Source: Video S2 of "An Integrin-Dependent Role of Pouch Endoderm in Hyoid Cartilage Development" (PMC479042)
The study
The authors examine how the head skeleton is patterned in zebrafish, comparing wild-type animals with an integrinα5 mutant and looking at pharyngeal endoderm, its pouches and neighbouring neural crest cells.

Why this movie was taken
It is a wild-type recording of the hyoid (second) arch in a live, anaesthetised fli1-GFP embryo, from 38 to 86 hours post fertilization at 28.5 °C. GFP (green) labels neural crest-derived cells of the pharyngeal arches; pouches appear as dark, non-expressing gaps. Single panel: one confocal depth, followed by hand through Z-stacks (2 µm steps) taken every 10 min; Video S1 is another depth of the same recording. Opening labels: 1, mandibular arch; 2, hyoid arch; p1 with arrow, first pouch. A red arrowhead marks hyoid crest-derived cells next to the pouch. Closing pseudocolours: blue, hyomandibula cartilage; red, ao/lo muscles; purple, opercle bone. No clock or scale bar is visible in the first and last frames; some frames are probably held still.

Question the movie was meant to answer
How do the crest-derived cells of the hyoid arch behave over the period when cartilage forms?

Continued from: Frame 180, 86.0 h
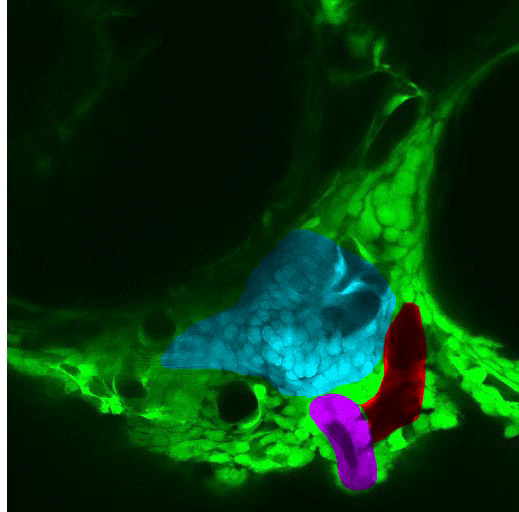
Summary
Neural crest cells supply the skeleton of the hyoid arch, and the endodermal first pouch beside them probably supplies cues, which this movie does not show. At the start, fli1-GFP-positive crest forms packed mesenchyme lining a deep pouch. Between 46.8 and 49.0 h the pouch-side band compacts from bordered, rounded cells into a smooth spindle, and it stays at the pouch through the following changes of depth. A larger ventral mass thins to a sheet by about 58 h, while a bright polygonal field forms behind the strip. Some cells lie side by side from about 77 h, though no long chondrocyte column appears. The closing overlay assigns both strip and field to one hyomandibula. Posteriorly, bright cells form an arc around a GFP-free space from about 64 h. The overlay places the ao/lo muscles in much of that space and the opercle over a cell-flanked slit that lengthened from about 73 h. Depth changes account for many of the apparent openings and closures. The opening image is held, so early times are probably several hours too late: the compaction may fall nearer 42-44 h.

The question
The movie answers partly. As a population, hyoid crest next to the pouch stays cohesive, compacts locally and becomes part of the hyomandibula; I saw no dispersal or migration away. The frames at 38.0, 49.0 and 59.5 h show the sustained pouch front and the compaction, and 86.0 h shows the outcome. Contact is less secure later, because the pouch cleft is hardly visible at 74.7 h. The arrowhead follows a region, not marked cells, and the depth drifts, so individual fates, divisions, deaths and exchanges with deeper tissue remain unknown. Stacking is only suggested here, whereas the companion recording at another depth shows a clear column of flattened cells in the symplectic. In the companion integrinα5 mutant, without a clear first pouch cleft, the hyoid cells look loose and polygonal at the stage when this strip is smooth. That is one animal at an unmatched depth, so this movie alone cannot show that the pouch is required.

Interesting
1. The pouch-side strip matches the field behind it in fli1-GFP at 54 h, then dims to about half by 62 h and a third by 72 h. It might differentiate earlier, making the hyomandibula a composite of two crest populations. I am sure of the difference but doubt that cause, because the mandibular wall across the pouch fades too, as depth would predict. Photoconverting each group in a sox9a or col2a1a reporter line would test this.

2. A GFP-poor gap ends inside the hyomandibula outline, bordered by branched bright cells from about 73 h. Zebrafish have a facial nerve foramen there (PMC11919851), so cartilage may form around the nerve. The gap seems real; its contents are a guess. A nerve reporter would identify them, and early nerve ablation would test whether the opening depends on them.

3. The slit under the opercle overlay about doubles in length between 75 and 85 h between cells on both flanks, perhaps two osteoblast layers enclosing matrix. In zebrafish the opercle starts as a spicule lined by osteoblasts (PMC2832765). I am fairly sure of the growth, less of the matrix. Live alizarin red with an sp7 reporter would test it.

